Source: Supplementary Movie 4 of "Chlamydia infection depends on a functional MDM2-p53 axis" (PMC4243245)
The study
The authors infect cultured human cells with Chlamydia trachomatis L2, a bacterium that grows inside host cells in a compartment called an inclusion, and follow p53, a stress-response protein, in single living cells with and without drugs.

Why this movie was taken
It is a late-stage drug test. MCF7 reporter cells carry p53-Venus (shown green), driven by a constitutive metallothionein promoter, and mCherry-53BP1 (red; 53BP1 is a DNA damage response protein). Uninfected reporter cells are known to show spontaneous, unsynchronised pulses of p53-Venus. Cells were infected at MOI 0.5, so infected and uninfected cells can share a field; infected cells are recognised by inclusions in brightfield. Chloramphenicol (10 µg/ml), which blocks bacterial protein synthesis, was added 24 h after infection. Single panel, brightfield with fluorescence overlaid. One frame every 20 min; the printed clock (h:min after infection) runs from 48:00 to 88:20. No scale bar is given.

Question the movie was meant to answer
With bacterial protein synthesis blocked, how does the p53-Venus signal behave over time in infected cells and in any uninfected neighbours, and what happens to the inclusions?

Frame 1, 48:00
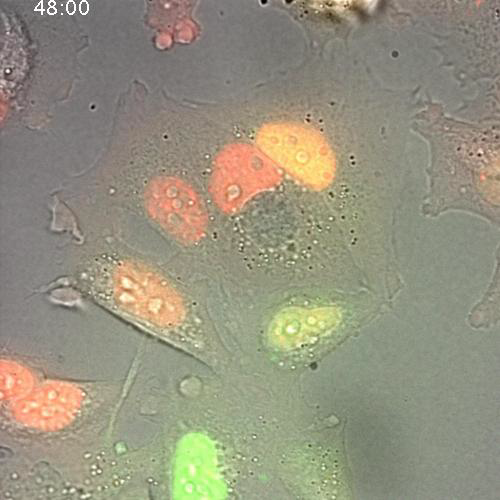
These MCF7 cells make p53-Venus from a constitutive promoter, so changes in nuclear Venus should mainly reflect how fast p53 is destroyed. In uninfected cells, MDM2 normally keeps p53 short-lived, and stress or spontaneous DNA damage briefly stabilises it, giving pulses that feedback through MDM2 ends. Chlamydia grows in a vacuole beside the nucleus and depends on bacterial proteins to maintain and enlarge it. The drug has already blocked their synthesis for 24 h, so the movie tests whether any hold on p53 persists and whether the inclusion survives.

One inclusion is recognisable: a rounded, granular body in the central cell group, pressed into a nucleus whose edge curves around it. That nucleus has little p53-Venus beside its mCherry-53BP1, while the one touching it has clearly more, so they probably belong to overlapping cells rather than a shared cytoplasm. Cells without an obvious inclusion also differ, from very high p53 in the nucleus at the lower edge, through moderate levels in a spindle-shaped cell, to almost none in the neighbouring pair. Such a spread fits unsynchronised pulsing, but one frame cannot separate pulse phase from fixed differences in expression, and small inclusions could be missed. A cell at the upper edge with diffuse mCherry carries a few blebs, which could mean either a contractile edge or early death.

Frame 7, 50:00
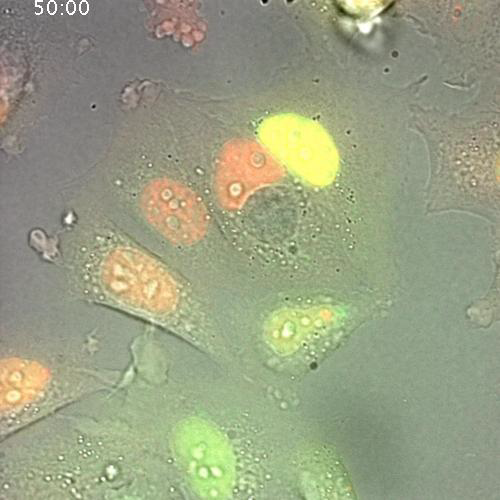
Neighbouring cells are moving through p53 pulses in opposite directions. The nucleus touching the inclusion-bearing group accumulates p53-Venus so fast that it reaches the display ceiling by about 49:00 and stays there, so its true level after the first hour is hidden. The very bright nucleus at the lower edge loses much of its signal, visibly in the last 40 minutes. With a constitutive promoter, the rise suggests p53 is escaping degradation, and the fall that breakdown, probably through MDM2, has resumed. This favours pulsing over fixed expression differences. One nucleus at the left edge also shows a modest rise relative to mCherry-53BP1.

The nucleus indented by the inclusion stays far lower in p53-Venus, with at most a slight gain that its bright neighbour's glow could partly explain. Its strong contrast with the adjoining nucleus supports separate cells, since nuclei in one cytoplasm would probably respond together. The inclusion neither expands nor breaks down. Low p53 could reflect lasting bacterial suppression or simply a trough, and two hours cannot distinguish them. A 53BP1-rich spot appears at one end of a p53-positive nucleus, possibly a damage focus.

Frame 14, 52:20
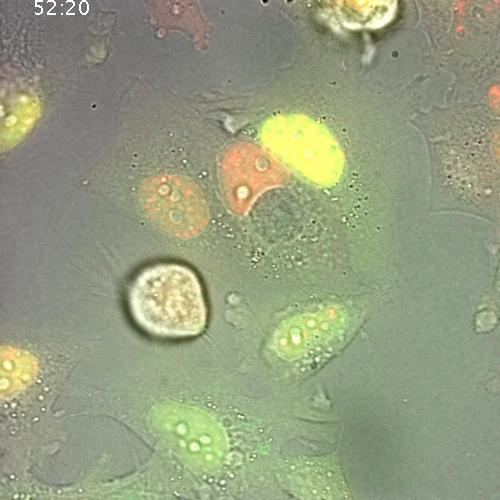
The spindle-shaped cell enters mitosis, so at least one host cell is still cycling more than 24 h into drug treatment. Its chromatin turns coarse and its nucleoli lose definition, then between 51:40 and 52:00 the nuclear outline disappears, probably as the envelope breaks down. By 52:20 the cell has rounded up, leaving thin retraction fibres attached to the substrate. Its smooth, unblebbed surface favours mitosis over death, though division has not yet been seen. No inclusion is evident in it.

p53 continues to change out of step among cells without obvious inclusions. The left-edge nucleus keeps gaining p53-Venus relative to mCherry-53BP1, while the lower nucleus dims early, then holds an intermediate level. The low-p53 nucleus beside the infected cell acquires small 53BP1 foci and a faint p53 rise, perhaps a response to spontaneous DNA damage.

The infected nucleus also gains a little p53-Venus by 52:20. Its whole nuclear outline stands out, including the side away from the very bright neighbour, while the cytoplasm just beyond hardly changes; so the gain is probably partly its own p53, although glow from the neighbour contributes. It stays far below the neighbour. Its inclusion persists without growing. Blocking bacterial protein synthesis has therefore not cleared this inclusion, and p53 beside it recovers at most weakly so far.

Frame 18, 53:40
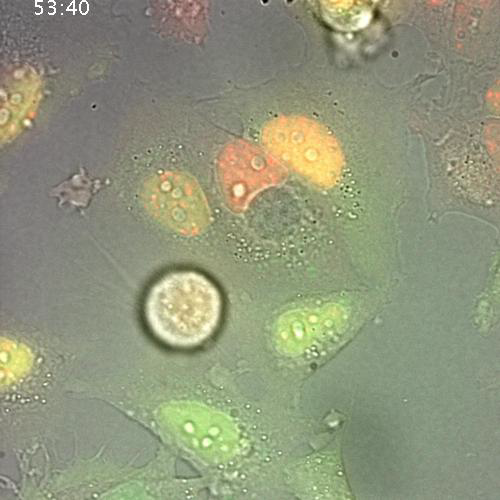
The nucleus touching the infected cell now ends its p53 pulse. p53-Venus stays at the display ceiling until about 53:00, then drops sharply over 53:20-53:40 while mCherry-53BP1 remains. Because the promoter is constitutive, a selective loss this fast points to renewed degradation, probably by MDM2 that p53 itself induced. The moment of its true peak is hidden by the ceiling, and the rise was already under way at 48:00, so this pulse spans more than five and a half hours.

The paired nucleus on the other side of the infected cell gains p53 as its 53BP1 foci become more distinct, which strengthens the link to DNA damage, though it does not prove cause. The lower nucleus also brightens slightly again, so a second pulse may be starting.

The nucleus indented by the inclusion loses much of its slight p53-Venus gain, roughly alongside the bright neighbour's fall. That timing fits a very weak p53 pulse of its own, borrowed glow, or both; either way, it never approaches the neighbours' levels. Its inclusion persists without growing. The mitotic cell becomes nearly spherical but has not divided after at least 80 minutes of rounding.

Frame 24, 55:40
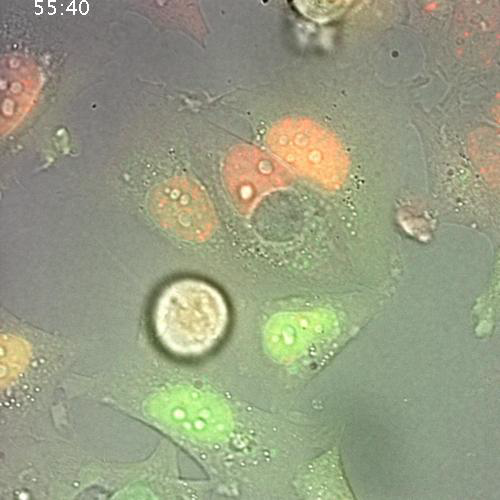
Several cells without obvious inclusions now end their p53 pulses, each on its own schedule. The upper nucleus at the left edge loses most of its p53-Venus within about an hour while keeping mCherry-53BP1, completing a rise and fall of roughly five hours. The lower left-edge nucleus follows later, and the nucleus touching the infected cell falls further. The nucleus with 53BP1 foci also loses p53, yet its foci remain, so p53 here does not simply track visible foci. MDM2 feedback probably drives these losses. Meanwhile two p53-rich nuclei below brighten, which supports a new pulse in the lower one.

The nucleus indented by the inclusion loses the rest of its slight p53-Venus gain and returns to a low level by about 54:40. Because that faint signal could be seen at all, a completely silent reporter is less likely, though weak expression and glow from the neighbour both remain possible; strongly damped p53 fits too. Its inclusion persists without growth; its edge looks sharper, perhaps from focus.

The rounded cell still has not divided after more than three hours, suggesting a mitotic delay, perhaps at the spindle checkpoint.

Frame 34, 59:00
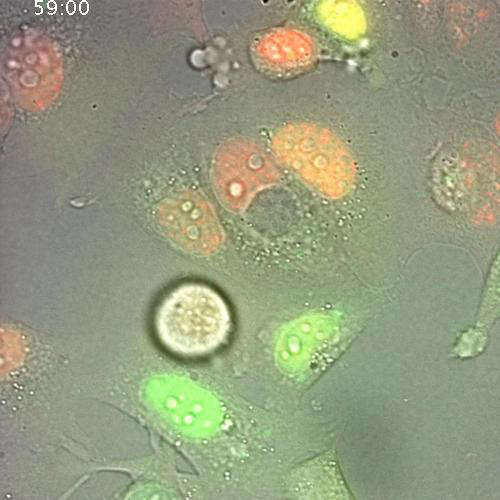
P53 in the cells without obvious inclusions keeps cycling. The nucleus touching the infected cell starts to regain p53-Venus relative to mCherry-53BP1, faintly by 58:20 and more clearly by 59:00. This is probably a second pulse, as stabilised p53 builds up again once MDM2 falls. The lower left-edge nucleus loses most of its p53 within about the first hour, while the two p53-rich cells below diverge, one brightening and the other starting to fade after about 58:00. The paired nucleus keeps several 53BP1 foci although its p53 has settled to a low plateau.

The nucleus indented by the inclusion shows no rise here, which fits suppression but does not separate it from weak reporter expression. Its inclusion does not grow; since 48:00 its diameter has fallen by roughly a tenth, though the blurred early edge makes the start uncertain.

The rounded cell has not divided after more than six hours, so mitotic arrest is now likely. The refractile cell at the upper edge comes into view as two adjoining cells with intact nuclei, one rich in p53, beside a cluster of blebs. They could be sisters of a division hidden by the edge, or simply neighbours.

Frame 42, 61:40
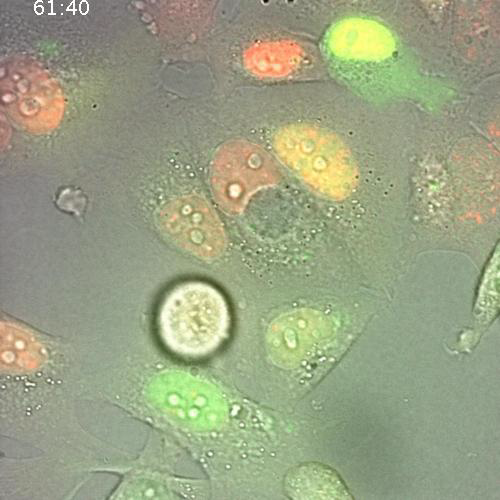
The nucleus touching the infected cell is now clearly in a second p53 pulse: p53-Venus climbs through the interval while mCherry-53BP1 persists, and it is levelling off at about 61:20-61:40. Since the first maximum fell somewhere between 49:00 and 53:00, the two peaks lie roughly eight and a half to twelve and a half hours apart. Spontaneous p53 pulses in unstressed cells are irregular and asynchronous in other work [PMC3218058], so a new spontaneous trigger fits better than a tightly timed MDM2 oscillation. In the opposite phase, the right-hand of the two lower p53-rich cells loses much of its p53, mostly after about 59:40, and the other begins to dim about an hour later.

The infected nucleus stays low through the start of this second neighbouring pulse, and its inclusion persists without growth or collapse. Continued suppression remains plausible, but weak reporter expression is still not excluded.

The p53-rich upper cell flattens and extends a broad protrusion, so high p53 is not killing it here. Venus also fills its cytoplasm, probably reflecting very high expression. The rounded cell remains undivided after more than nine hours, consistent with mitotic arrest.

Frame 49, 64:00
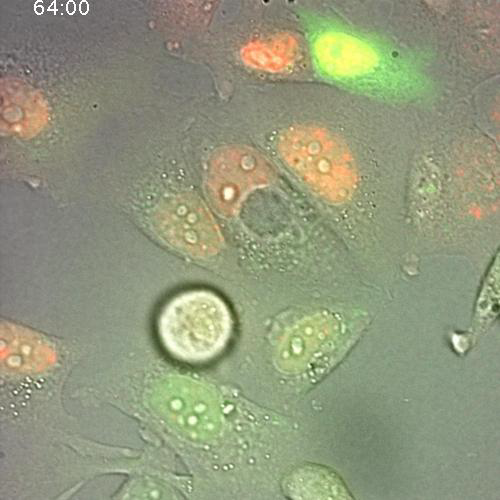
The nucleus touching the infected cell peaks and then ends its second p53 pulse. p53-Venus is highest until about 62:00, then falls steadily to a low level by 64:00, while mCherry-53BP1 remains and its patches stand out, perhaps partly because less Venus masks them. This repeats the selective loss of the first pulse, so MDM2-driven degradation has probably resumed. The lower p53-rich cell also dims. The upper left-edge nucleus moves the other way, gaining p53-Venus slowly over steady mCherry-53BP1, so it is probably starting a new pulse.

The infected nucleus has stayed far below two neighbouring pulses, which strengthens the contrast without excluding weak reporter expression; a very faint Venus gain near 63:40 is at the limit of what can be seen. Its inclusion still indents the nucleus but is shrinking slowly, its diameter now about a sixth smaller than at 48:00. A seam becomes visible between this cell and the pulsing one, supporting separate cells.

The p53-rich upper cell extends a second protrusion, and Venus brightens in its cytoplasm, from further accumulation, reduced nuclear retention or thicker cytoplasm. The rounded cell remains undivided after about twelve hours.

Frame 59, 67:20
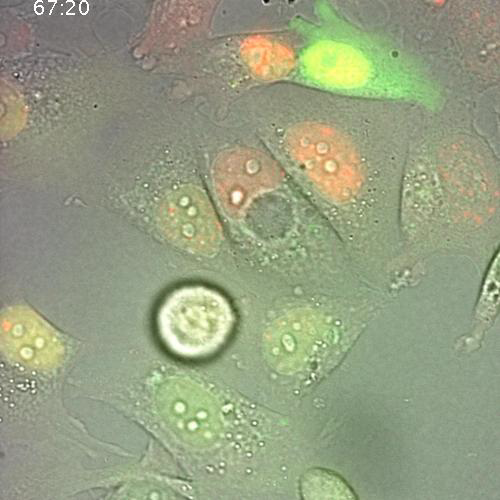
Both left-edge cells are in new p53 pulses as the cell touching the infected one settles into its trough. The lower left-edge nucleus gains p53-Venus relative to mCherry-53BP1 steadily from about 65:00 and is still high at 67:20. The upper one, whose rise was already under way, gains slowly, peaks near 66:40-67:00 at a lower level and is starting to fall. The two therefore differ in start, speed and height, which suggests that each cell escapes MDM2-driven degradation on its own schedule rather than through a shared signal. The paired nucleus beside the infected cell also shows a modest gain in p53, while small 53BP1 foci remain.

The infected nucleus shows no comparable rise. Its inclusion neither grows nor collapses more than 43 hours after the drug was added, so its membrane persists despite the block on new bacterial proteins. Cell borders now show on both sides of this cell, supporting its separation from the pulsing neighbours.

The rounded cell remains intact and undivided after about 15 hours, so prolonged arrest is still likely.

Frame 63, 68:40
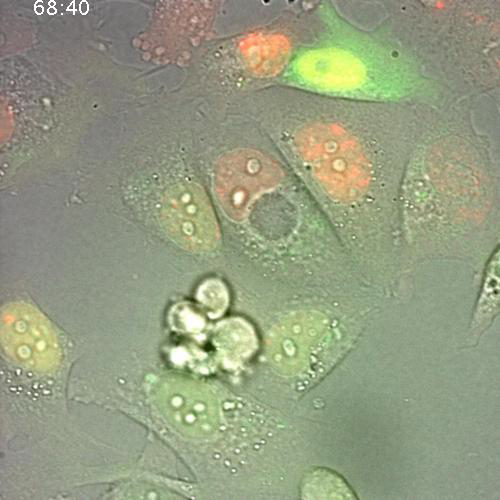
The long-arrested mitotic cell loses its rounded form about 16 hours after rounding. It stays intact through 67:40, then by 68:00 its surface erupts into large blebs, and by 68:40 it is a cluster of rounded, membrane-bounded lobes of unequal size. This could be apoptotic fragmentation after prolonged arrest, or an attempt to leave mitosis in which a contractile cortex cuts an abnormal cell into several lobes. In other arrested cells, death and slippage out of mitosis compete as alternative fates [PMC3006339], and shape alone does not decide here. With no inclusion evident in it, neither infection nor the drug can be assigned as the cause. At the upper edge, the cell with diffuse mCherry is again studded with blebs, a state it has entered and left before.

The adherent neighbours keep their own p53 schedules. The upper left-edge nucleus loses p53-Venus further, mainly after 68:00, but keeps mCherry-53BP1, ending its pulse, while the lower one stays high. The infected nucleus remains low, and its inclusion persists beside it, with no matching collapse or p53 response.

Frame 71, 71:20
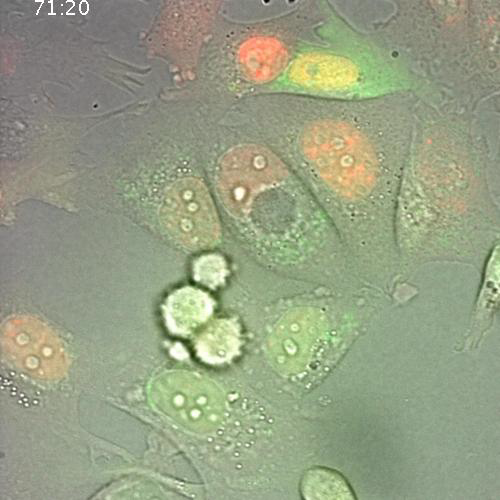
Two more cells without obvious inclusions lose nuclear p53, again on separate schedules. The lower left-edge nucleus drops mostly between 69:20 and 71:00, while mCherry-53BP1 persists, ending the pulse that outlasted its neighbour's. The very p53-rich upper nucleus shifts toward mCherry-53BP1 after about 70:00, yet Venus remains in its cytoplasm; nuclear degradation or export could explain this. The paired nucleus beside the infected cell loses about a third of its p53 by 71:20, soon after its last distinct 53BP1 foci disappear. Repair ending the stimulus would fit, though its mCherry has also faded.

The infected nucleus stays low, and its inclusion keeps its size and indentation over these hours, more than 47 hours after drug addition. Venus-channel puncta in its cytoplasm look somewhat stronger, but their granular pattern suggests autofluorescent organelles rather than nuclear p53 recovery.

The lobed mitotic cell settles into three rough-surfaced spheres and a smaller body. Apoptotic bodies remain possible, but so does abnormal multipolar cleavage. The upper diffuse-mCherry cell loses most of its blebs, weakening the idea that it is dying.

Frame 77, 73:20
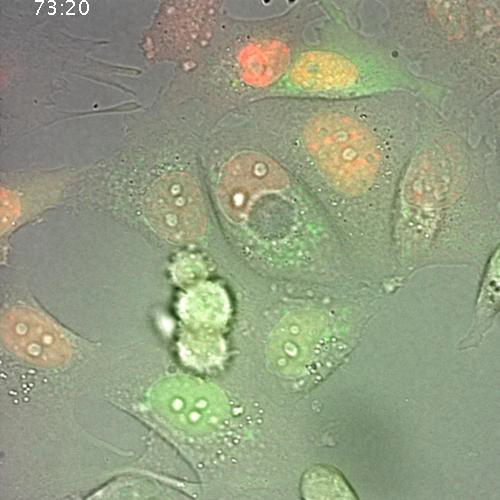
The nucleus touching the infected cell begins to regain p53-Venus, shifting gradually relative to mCherry-53BP1 from about 72:20. This is probably the start of a third pulse, about ten hours after the last peak. The left of the two lower p53-rich cells accumulates p53 faster, mostly after 72:20, so degradation has probably slackened there too. The very p53-rich upper cell does the opposite: Venus falls in both nucleus and cytoplasm, which favours real p53 loss over export alone. The paired nucleus also keeps dimming.

The infected nucleus stays low as a third neighbouring rise begins. Its inclusion keeps its size and indentation about 49 hours after drug addition, while Venus-channel puncta around it strengthen.

The lobes of the arrested cell pull into a row, their surfaces still bristling with small protrusions, and their Venus-channel signal climbs while mCherry barely changes. The cell may be accumulating p53 as it leaves arrest, although thicker cytoplasm or autofluorescence could add to it. Such active, persistent surfaces keep abnormal multipolar cleavage possible, but no lobe has clearly spread. The upper diffuse-mCherry cell is studded with blebs again, so its fate remains open.

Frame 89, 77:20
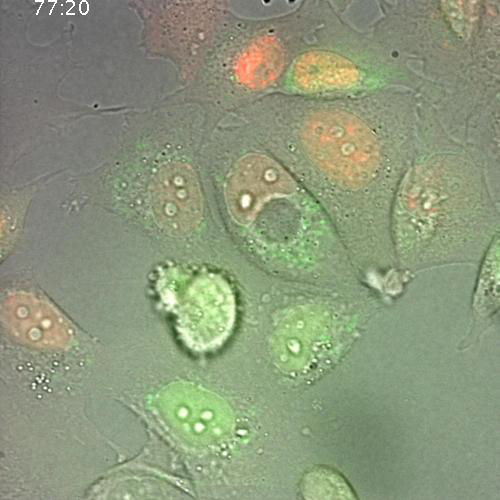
The nucleus touching the infected cell completes a third, lower p53 pulse. p53-Venus is highest at about 74:40-75:20 and then falls until patchy mCherry-53BP1 dominates again by 77:20, so degradation, probably by MDM2, has resumed. This peak comes about 13 hours after the second, which again suggests irregular triggering. The left of the two lower p53-rich cells peaks at nearly the same time, about 75:00, and starts a slower decline. A nucleus at the left edge, perhaps the upper one returning, gains some p53 before leaving view.

The infected nucleus has now stayed low through a third neighbouring pulse, and its inclusion keeps its size about 53 hours after drug addition. Suppression still fits, though weak reporter expression could too.

Two lobes of the arrested mitotic cell merge: their cleft fades after 75:20, leaving one large oval body with a small blebbing lobe attached. Separate apoptotic bodies would not normally rejoin, so the lobes probably shared cytoplasm, and failed multipolar cleavage fits better than apoptosis. Its Venus-channel signal stays raised, which would fit p53 induced after an abnormal mitosis but does not prove it. The diffuse-mCherry cell has again lost most of its blebs, making its blebbing look reversible.

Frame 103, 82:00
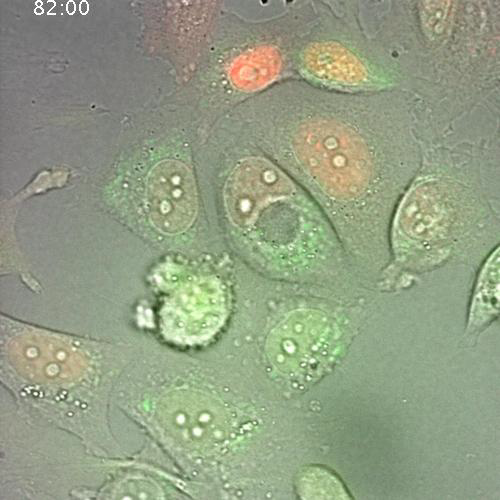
The left of the two lower p53-rich cells now ends its pulse. Nuclear p53-Venus fades steadily from 77:20, mostly by 80:20, leaving a pale nucleus by 82:00, while the other lower cell dims less and stays Venus-positive. Degradation, probably by MDM2, has therefore resumed strongly in one neighbour without matching the other. The cell touching the infected one stays in its trough, its 53BP1 patches becoming fewer and less distinct.

The infected nucleus remains low, and its inclusion still indents it at similar size about 58 hours after drug addition. A softer rim alone does not show breakdown. Blocking bacterial protein synthesis still neither clears this inclusion nor visibly restores p53.

The arrested cell extrudes a small refractile body from the cleft between its lobes, beginning near 79:00 and projecting clearly by 80:20. Its main body rounds up again and keeps blebbing. Shedding of cytoplasm could follow failed cleavage, but late death is also possible. The cell to the right retracts and thickens along its edges.

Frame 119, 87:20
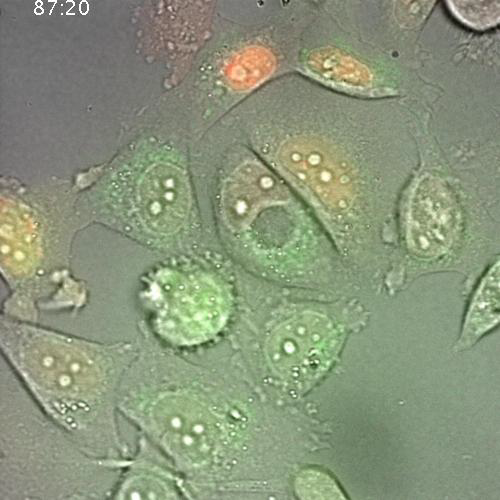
The nucleus touching the infected cell starts what is probably a fourth p53 pulse. p53-Venus rises relative to mCherry-53BP1 from about 84:40 and more clearly from 85:40, roughly ten hours after the third peak, so p53 is probably escaping degradation again. A p53-positive nucleus also comes into view at the left edge as its cell advances behind ruffling protrusions. It may be the upper left-edge cell returning, but the gap in view leaves its pulse phase uncertain.

The infected nucleus still shows no rise, across a sharpened border with this neighbour. Its inclusion stays about the same size more than 63 hours after drug addition, so prolonged inhibition has neither cleared it nor visibly restored p53. Weak reporter expression remains an alternative.

The arrested cell draws its refractile body back into the cleft by about 84:40 and becomes more nearly one sphere. The body was therefore probably still attached, which weakens my earlier suggestion of shedding; continued surface contractility fits better.

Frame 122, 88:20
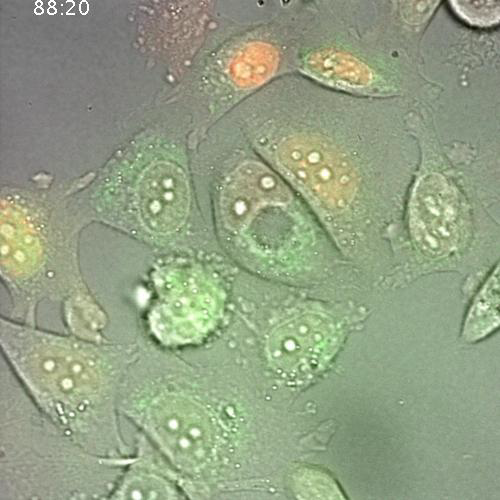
The left-edge cell, still rich in nuclear p53, keeps moving while p53 is high. Its upright, folded ruffle collapses toward the lower neighbour between 87:40 and 88:00, then flattens into a thin lobe against that cell's border by 88:20, probably as actin-driven protrusion gains adhesion.

The nucleus touching the infected cell holds its raised p53-Venus without a clear further gain, so its probable fourth pulse is unfinished. The infected nucleus stays low, and its inclusion still indents it more than 64 hours after drug addition. Over the whole movie the inclusion has shrunk slowly, losing about a quarter of its diameter, but it has not been cleared. Apart from a faint gain near 52:00, its nucleus never showed a clear p53 pulse. Lasting suppression fits, but this is one infected cell, and weak reporter expression remains possible.

The arrested cell pushes a refractile body from its cleft again by 87:40 and keeps it out. Repeated extrusion at one site supports a persistent weak spot in a contractile cortex; its fate is unresolved.

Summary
P53-Venus is made continuously in these cells, so its nuclear level should mainly report how fast p53 is destroyed, probably through MDM2. Cells without visible inclusions pulse out of step. The cell touching the infected one is at the display ceiling from about 49:00 to 53:00, so its first peak cannot be timed; it peaks again near 61:20–62:00 and 74:40–75:20, then probably begins a fourth rise near 84:40. The left-edge and lower cells rise and fall on other schedules. The one clearly infected nucleus stays far lower throughout. It gains a little Venus up to about 52:20 and loses it by 54:40, partly or wholly glow from its bright neighbour, then stays nearly flat. Its mCherry-53BP1 also fades, as in several cells, perhaps partly by bleaching or dilution.

Its inclusion persists for more than 64 hours after chloramphenicol addition, still indenting the nucleus, but shrinks slowly: its diameter falls by about a quarter, mostly before about 68:00, although the blurred early edge makes the start uncertain. A spindle-shaped cell without an evident inclusion rounds up by 52:20, stays undivided for about 16 hours, breaks into lobes at 68:00–68:40, gains Venus-channel signal from about 71:00, then partly re-fuses after 75:20.

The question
The movie answers it partly. Cells without visible inclusions keep pulsing p53-Venus, as the neighbour's changing level between 48:00, 61:40, 67:20 and 75:00 shows. The infected nucleus shows no comparable pulse, only the faint early gain near 52:00, and is low at 55:40, 67:20, 73:20 and 88:20. The inclusion survives and shrinks slowly, so blocking new bacterial protein synthesis stopped growth but did not clear it; in the study's untreated movie one inclusion widens by about half within roughly eight hours. Lasting p53 suppression by bacterial or host proteins already in place is one explanation. Not all bacterial effects last: in other work, chloramphenicol removes actin from inclusions within an hour [PMC3469565]. Only one infected cell is followed, its Venus expression may simply be weak, and this movie contains no untreated infected cell. Some neighbours also stay low late on, and small inclusions could be missed.

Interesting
1. The arrested mitotic cell splits into lobes that rejoin and bleb for hours while its Venus-channel signal rises relative to mCherry. It may have left mitosis with failed, multipolar cleavage and induced p53; slow death with autofluorescence is also possible. Confidence is moderate for arrest and low for outcome. Labelled histone and tubulin, a caspase reporter and an MPS1 inhibitor would separate these.

2. Venus-channel puncta build up around the inclusion between about 69:00 and 75:00, then level off and weaken slightly; similar puncta appear in some cells without inclusions. They could be autofluorescent lysosomes, or Venus delivered for degradation. I am fairly sure of the increase and unsure of its cause. Reporter-free cells, spectral imaging and LAMP1 staining, with and without drug, would test this.

3. In the paired nucleus, 53BP1 foci outlast a p53 decline near 55:40, but a second p53 decline near 71:20 closely follows loss of its last distinct foci. Feedback may end one pulse before repair finishes and repair may end another, or foci and p53 may be unrelated. Confidence is low, since foci are few and mCherry fades. γH2AX staining, focus tracking and brief induced damage, with and without an MDM2 inhibitor, could test the link.

